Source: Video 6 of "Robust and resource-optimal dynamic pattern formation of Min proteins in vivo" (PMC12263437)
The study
The authors engineer E. coli strains in which the levels of the cell division regulators MinD and MinE can be changed, film MinD in growing cells, and compare its behaviour with reaction–diffusion models.

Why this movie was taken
It is the example for wild-type cells (label in the frames), against which cells with altered Min levels can be compared. Green is msfGFP fused to the N-terminus of MinD, so it shows where MinD is. The strain is probably SJ1695, with native control of the min genes; strain and growth medium are not stated for this file. Cells in the study's time-lapse movies were on agarose pads under a fluorescence microscope, normally at 37 °C. Right: the movie, with a clock (apparently min:s, 00:00 to 01:30; 46 frames, about 2 s apart) and a 4 µm scale bar. Left: a fixed strip of stacked small images, probably one cell at successive times; which cell is not stated. The methods mention photobleaching.

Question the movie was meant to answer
Where is MinD within wild-type cells, and does its distribution change over time?

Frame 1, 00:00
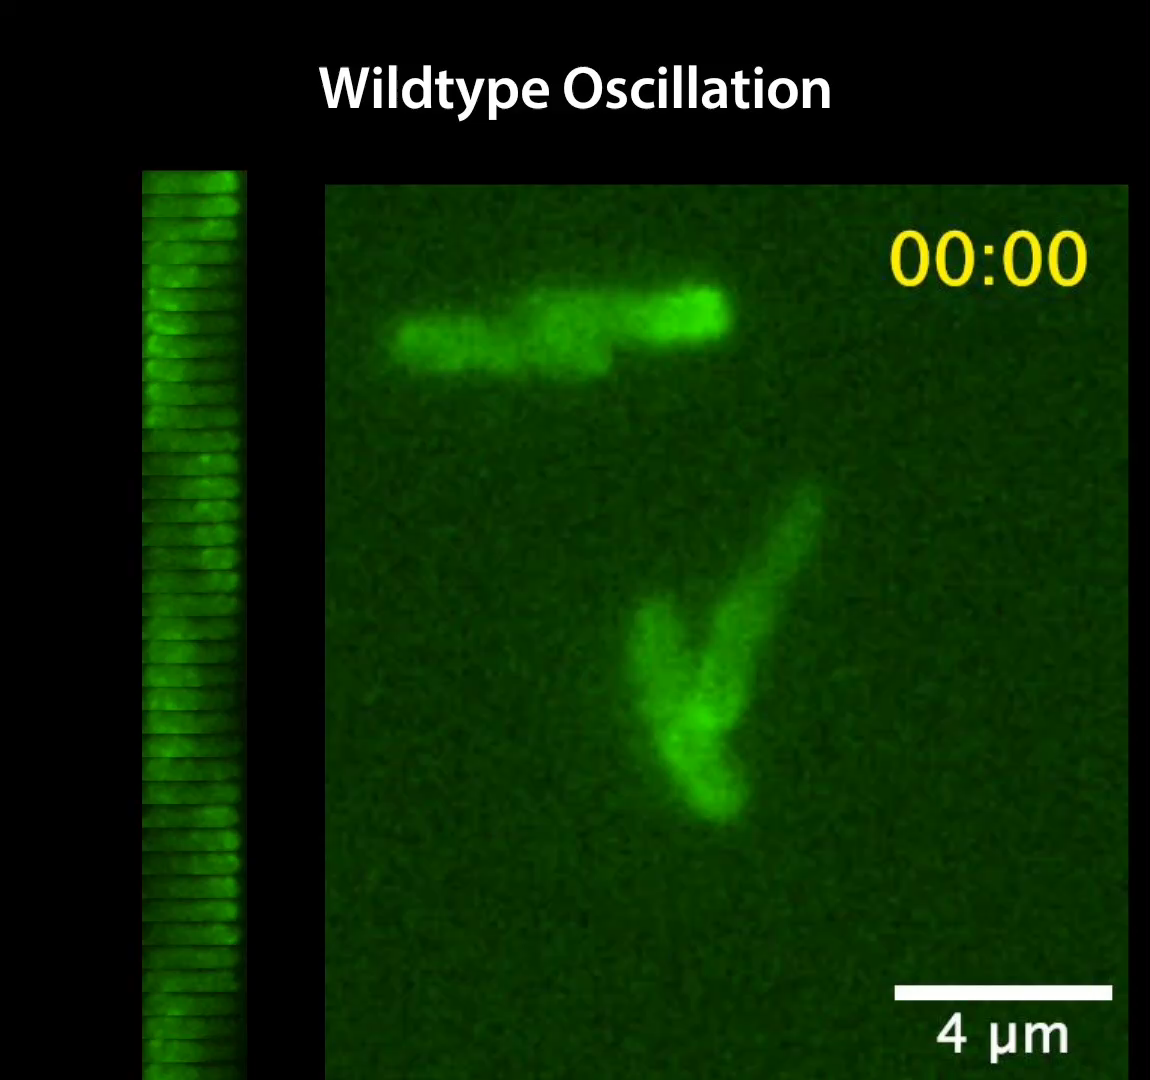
These are rod-shaped *E. coli* cells in two touching groups, carrying msfGFP-MinD as a readout of where MinD sits. From other work, ATP-bound MinD dimerises and inserts a C-terminal helix into the inner membrane, where it recruits more MinD, the division inhibitor MinC, and MinE. MinE triggers ATP hydrolysis and releases MinD. Freed MinD diffuses through the cytosol, reloads ATP and rebinds preferentially where MinE is scarce, typically at the opposite pole. Repeated over tens of seconds, this keeps MinC's average activity lowest at midcell, so the FtsZ ring forms there. The movie asks whether MinD redistributes this way at wild-type Min levels.

At this moment MinD is unevenly placed. In the staggered pair, one cell holds its strongest signal at the pole facing away from its neighbour, with a weaker signal toward its other end, as expected if much of its MinD is membrane-bound in a polar zone. In the V-shaped group, the slender cell is dim at its free end and brighter toward the junction, although touching or overlapping cells would add their signals there. One frame cannot separate oscillation from stable polarity. The strip opens with a cell matching this first one in shape and MinD pattern, so it is probably that same cell in time order; its signal shifting between cell ends suggests oscillation, but it would not be evidence from a further cell.

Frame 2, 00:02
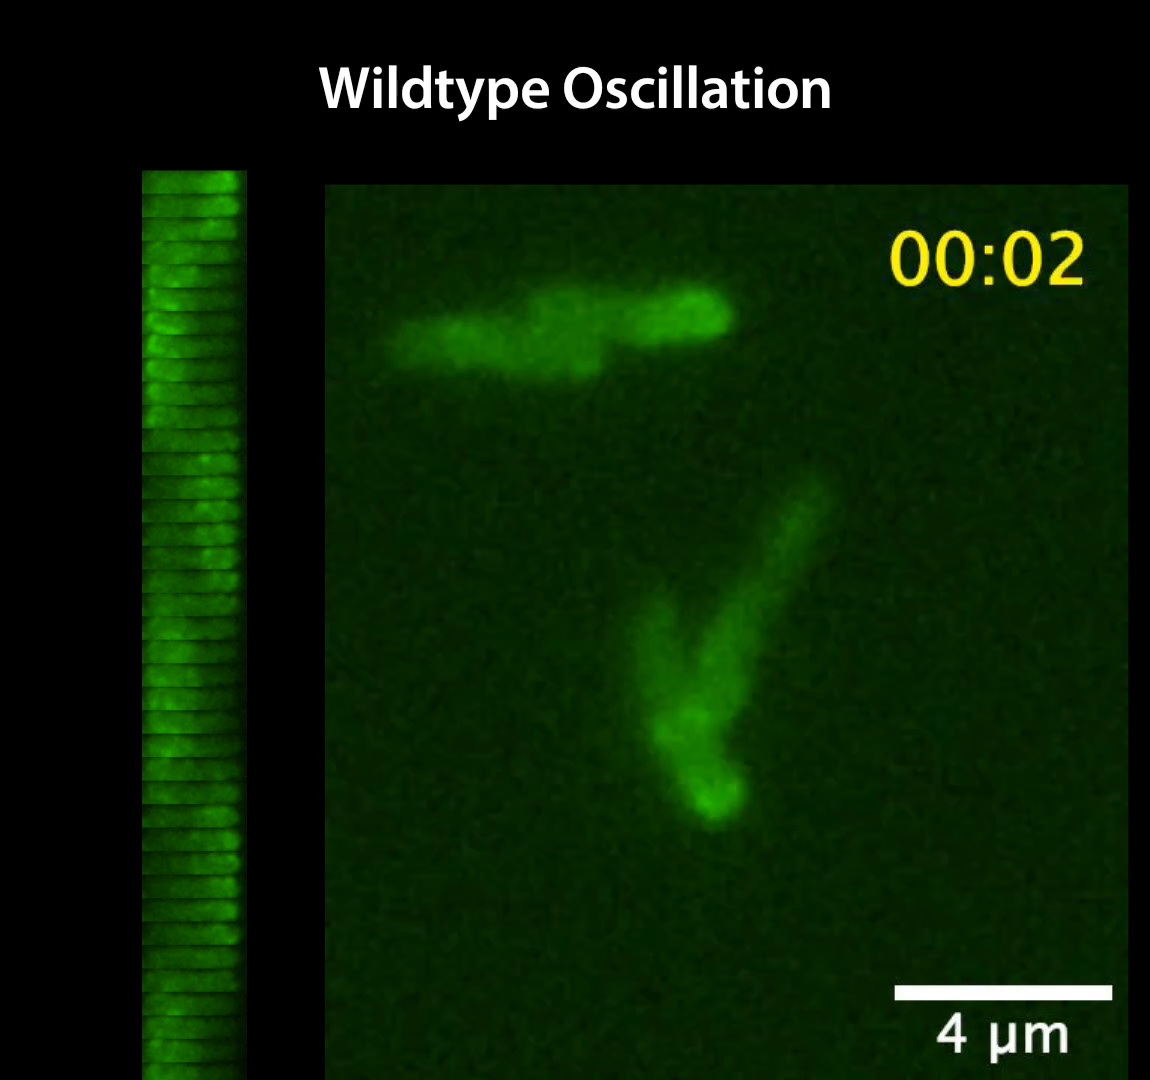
MinD is already being redistributed within at least two cells after 2 s. In the V-shaped group, the shorter, wider cell now has its clearest MinD signal as a compact cap at the pole beyond the junction, while its opposite, free end has faded more. In the staggered pair, one cell has lost much of the signal at its outer pole, leaving its brighter region further inward, whereas its neighbour still holds most MinD at its own outer pole.

The whole field, including the background, dims too, probably from bleaching or illumination, so only the changed proportions within each cell are informative.

Those changes fit MinE-stimulated release at one end and rebinding elsewhere. From other work, cytosolic MinD is given a diffusion coefficient of about 16 µm²/s (PMC11613459), fast enough to cross such a cell, about 4 µm long, in roughly half a second. Stable polarity now looks less likely in these cells, but oscillation requires the signal to return.

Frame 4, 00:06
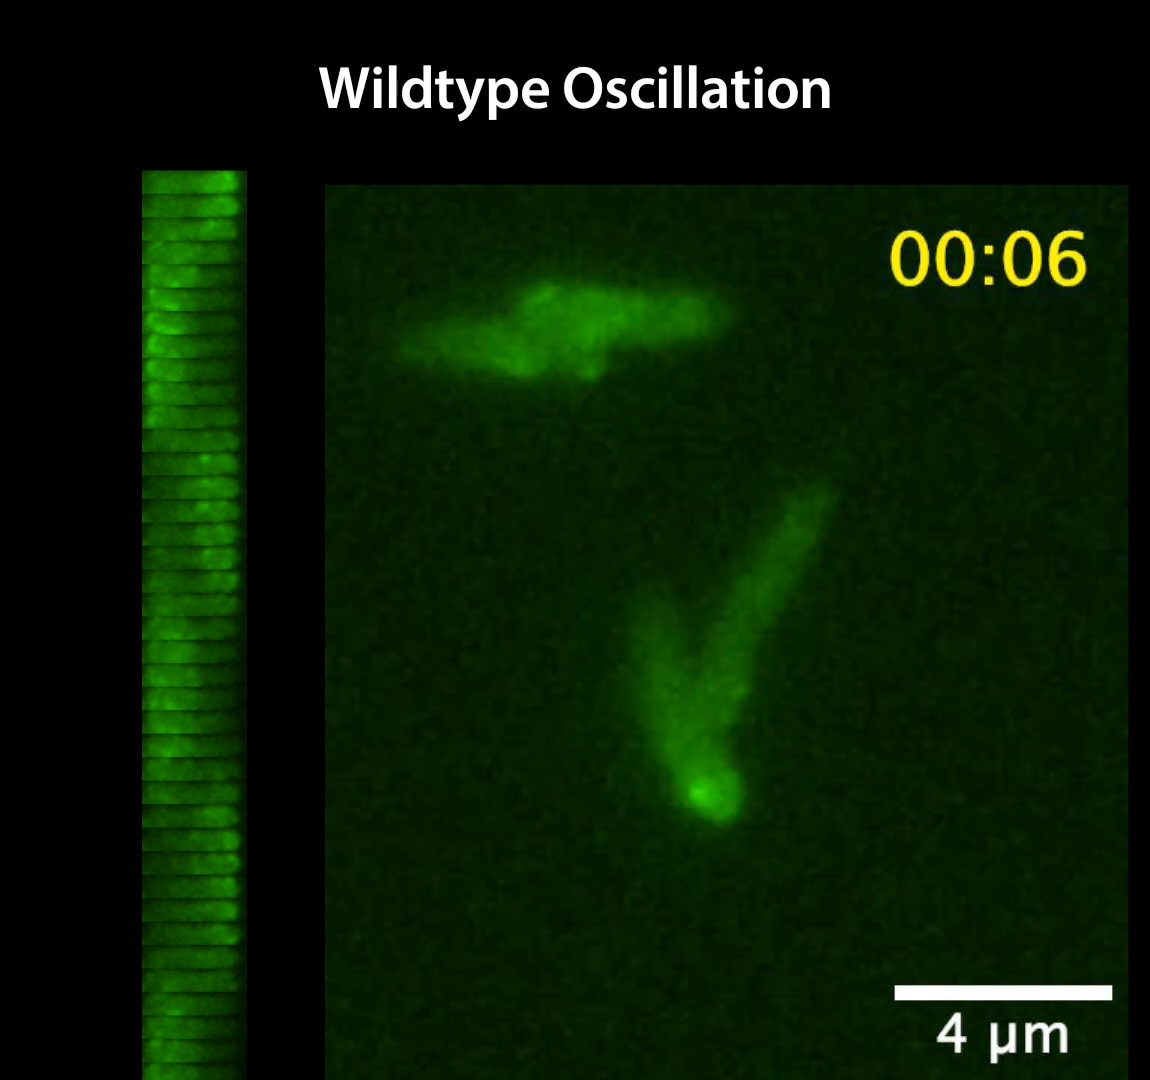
MinD has now left the outer pole of the staggered cell that still held it at 00:02. That pole stays bright at 00:04 but has dimmed by 00:06, while signal rises toward the cell's inner end. A hold followed by rapid loss fits MinE building up on a MinD zone until release outpaces rebinding, although MinE is not labelled here. Its neighbour's outer end is fainter too, with MinD now highest around its middle and in its inner half; part of the brightness where the two cells meet may be added signal from overlap.

In the V-shaped group, the shorter cell keeps MinD in a smaller, brighter cap at its far pole as the adjoining region dims, probably a polar zone retreating poleward. The slender cell has weakened its bias toward the junction and looks nearly even, perhaps because much of its MinD is in transit.

The cells are therefore at different phases, arguing against a field-wide illumination effect. No cell has yet clearly completed a return trip.

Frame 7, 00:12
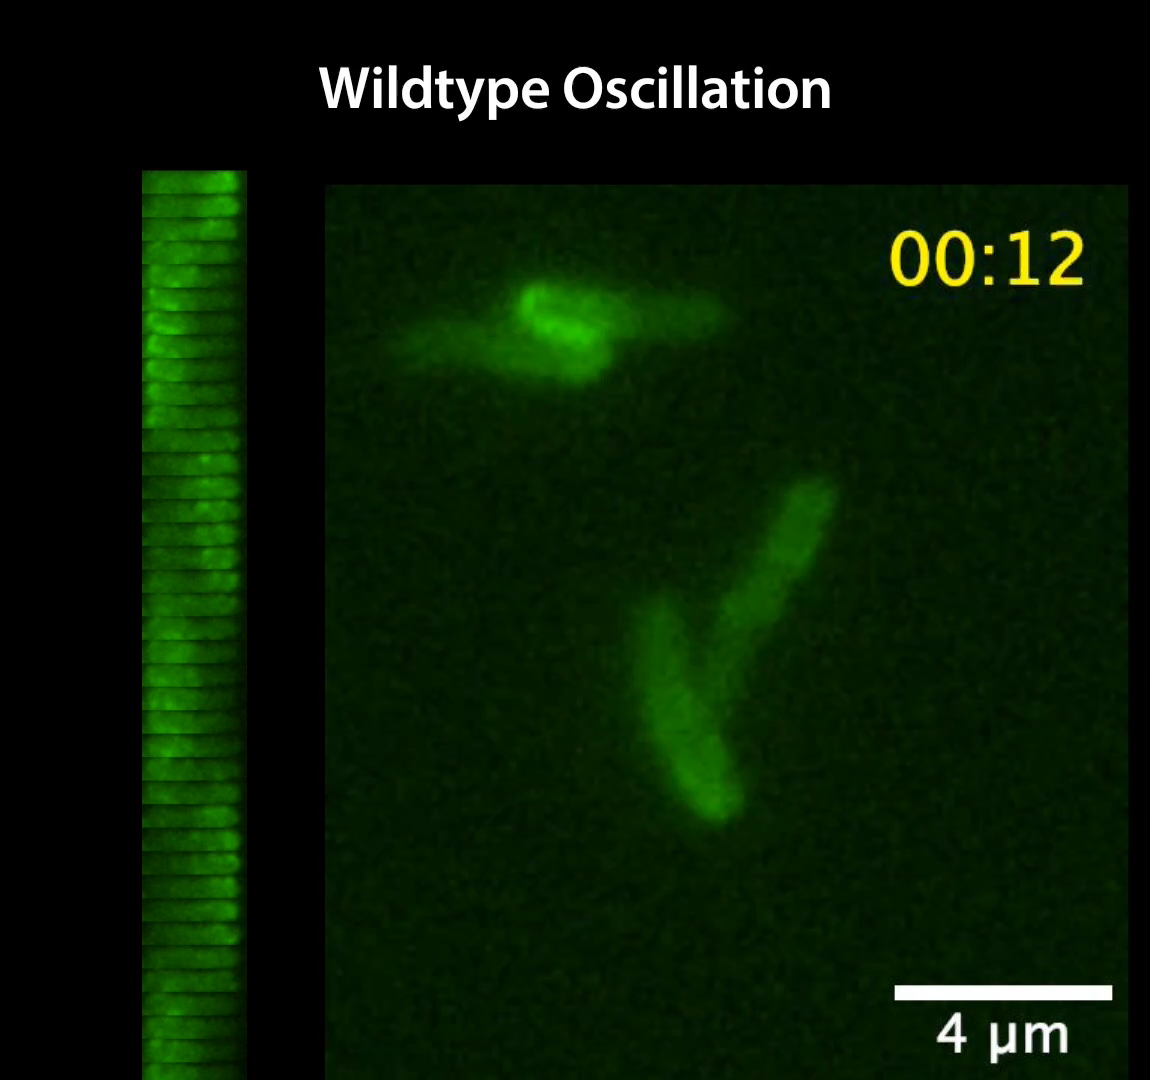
MinD has now changed ends in the slender cell of the V-shaped group: its free end, dim at 00:00, has filled by 00:12, while the part near the junction has faded. That is about half an oscillation cycle within 12 s, although light from the touching cell may have exaggerated its original bias.

The shorter cell keeps its far-pole cap tight through 00:08. From 00:10 the cap weakens and MinD begins to spread along the cell, with the free end recovering slightly, but the far pole is still its brightest part at 00:12. This looks like the start of release from a contracted zone, probably because MinE has begun to outpace rebinding there, and the transfer is not yet complete.

In the staggered pair, both cells have built up MinD at their inner ends and largely emptied their outer ones. One inner end shows a bright rim around a dimmer interior, as expected for membrane-bound MinD, though contact between the cells may brighten their shared edge. A full return has still not been seen.

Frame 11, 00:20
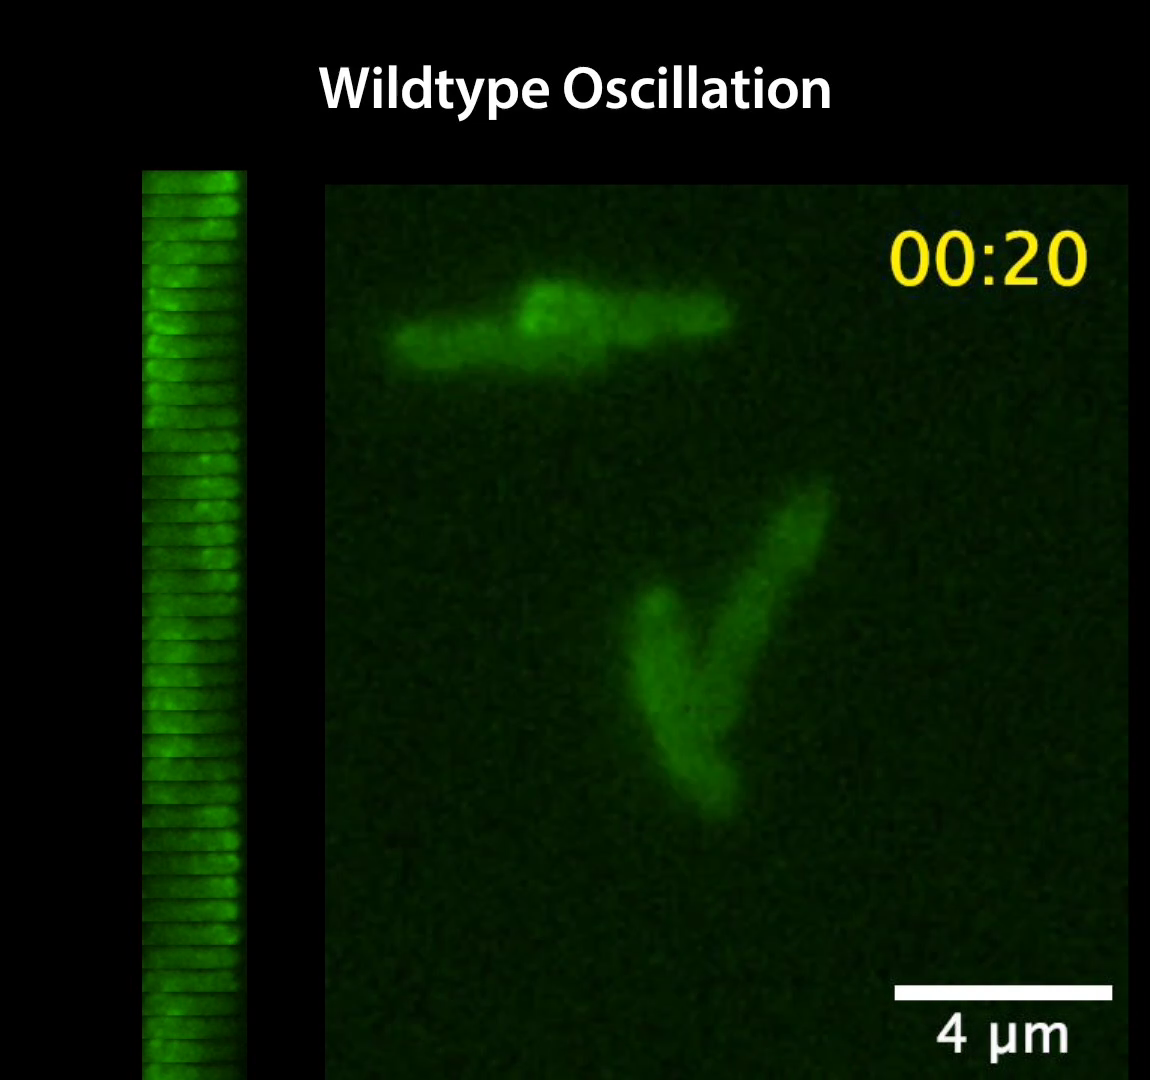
MinD is now returning to the outer ends of both staggered cells, the reversal needed to distinguish oscillation from a single relocation. One cell refills its outer half first, from about 00:16, and its pole is clearly bright by 00:20. At 00:18 a dimmer band separates this new zone from the remaining inner signal, as expected if released MinD crosses the cytosol and rebinds at the distant end rather than sliding along the membrane. Its neighbour holds MinD inside until 00:18, then its outer end brightens, though its inner end remains brightest. That neighbour's outer zone at 00:00–00:04 was an old one about to be lost, whereas this one is only forming, so its full period must be longer than 20 s.

In the V-shaped group, the slender cell loses most of its free-end enrichment by 00:16–00:18 and becomes nearly even. The shorter cell keeps its strongest signal at the far pole until 00:16. By 00:20 that pole has faded while its free half has gained MinD, presumably through MinE-driven release and rebinding.

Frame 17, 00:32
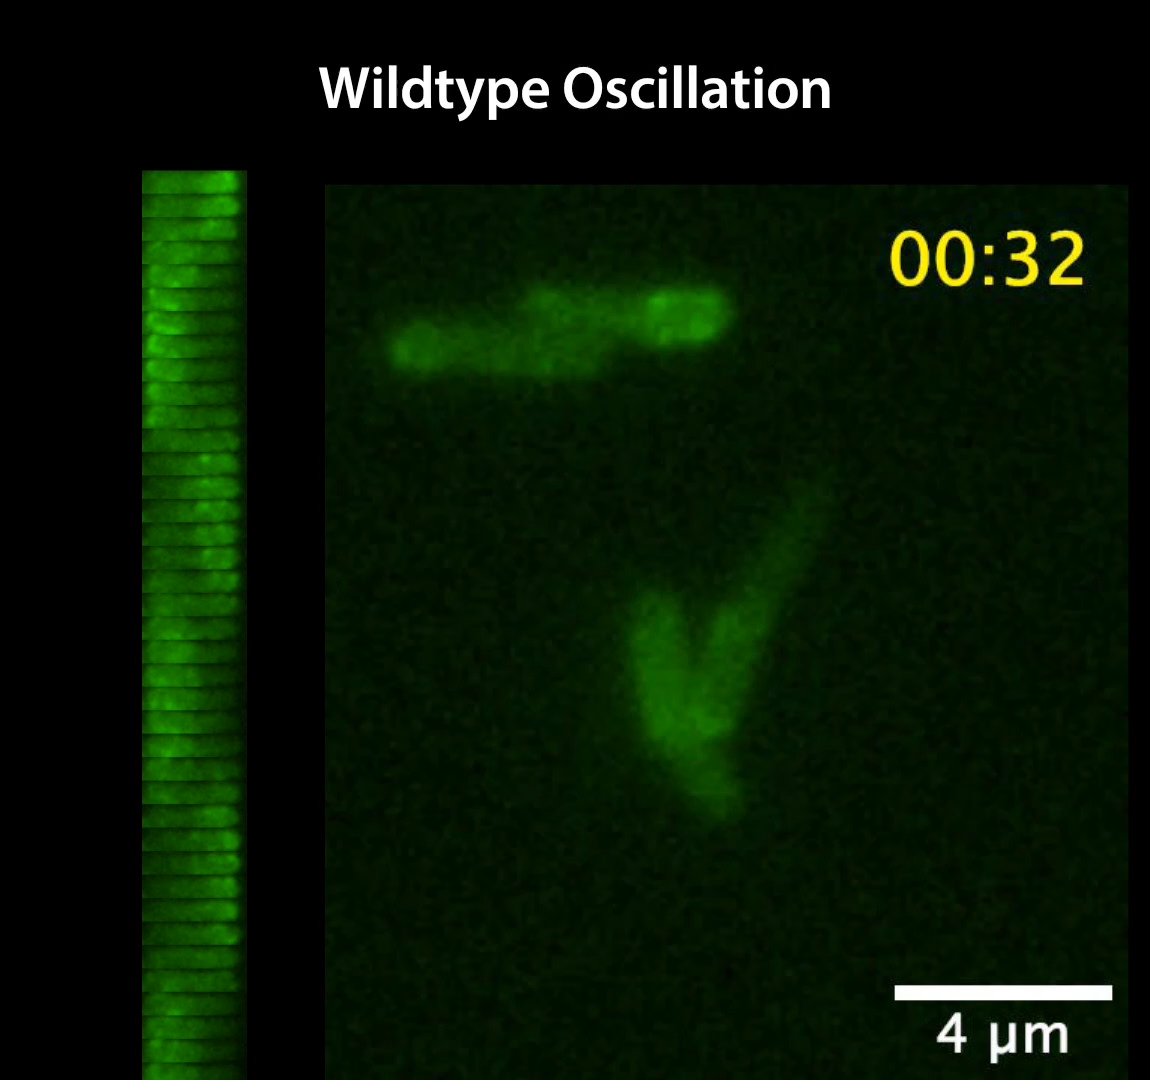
MinD has now completed a full round trip in several cells, so this is oscillation and not a single relocation. In the staggered cell that was still brightest inside at 00:20, MinD leaves the inner end within about 4 s. It then stays in the outer half, condensing by 00:32 into a short polar zone with a bright rim, as expected for membrane-bound protein. Its neighbour's outer zone also shrinks to a cap. Fast transfer followed by slower retreat suggests quick cytosolic diffusion and rebinding, with MinE (unlabelled) then eroding the zone from its midcell edge.

In the V-shaped group, the slender cell's free end empties as its junction half refills, restoring its 00:00 bias. The shorter cell builds a tight free-pole cap by 00:26–00:28, then loses it by 00:32 as MinD gains nearer the junction, where overlap may add signal.

The slender cell's return to its starting bias, and the staggered cell's return to a shrunken outer cap, put the period at about 30 s.

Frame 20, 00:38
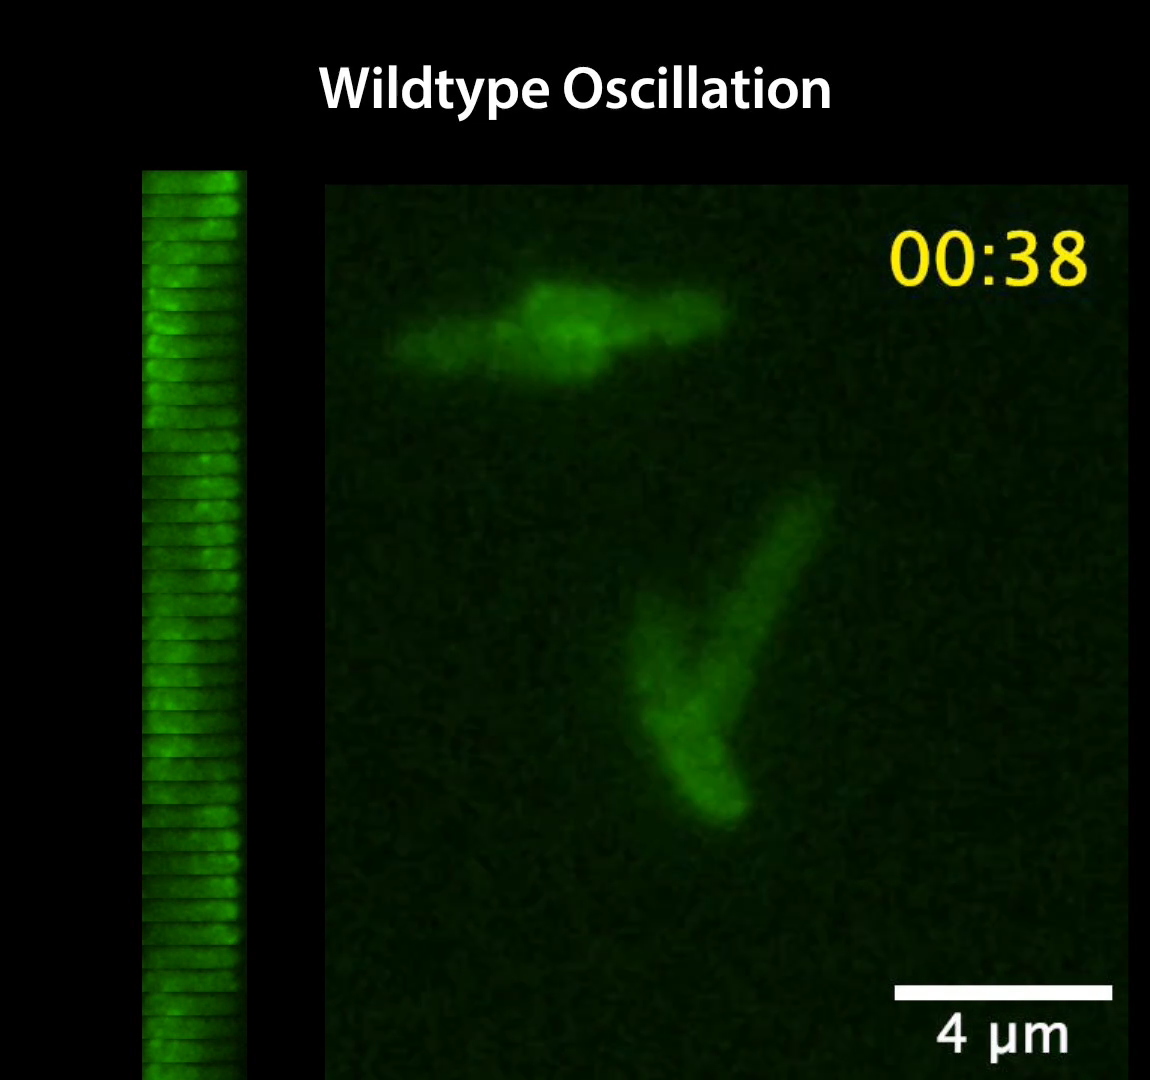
MinD is switching halves again, and this repeat supports a period near 30 s. In the staggered pair, both outer caps are still visible at 00:34. MinD is spread along both cells by 00:36, and by 00:38 it is concentrated at their inner ends. The same transfer began around 00:04–00:06. The spread stage fits MinD leaving the old zone and rebinding at the other end, probably with MinE stripping the last of the cap, though the brightest patch, where the cells meet, may include overlapping signal. The two cells now switch almost together; similar periods could explain this without any coupling between them.

In the V-shaped group, the shorter cell empties its free half and refills its far half by 00:38. That zone is broad, unlike the compact cap at 00:06, as expected for a newly assembled zone that MinE has not yet eroded. The slender cell's free end is recovering, leaving MinD nearly even along it, much as at 00:06.

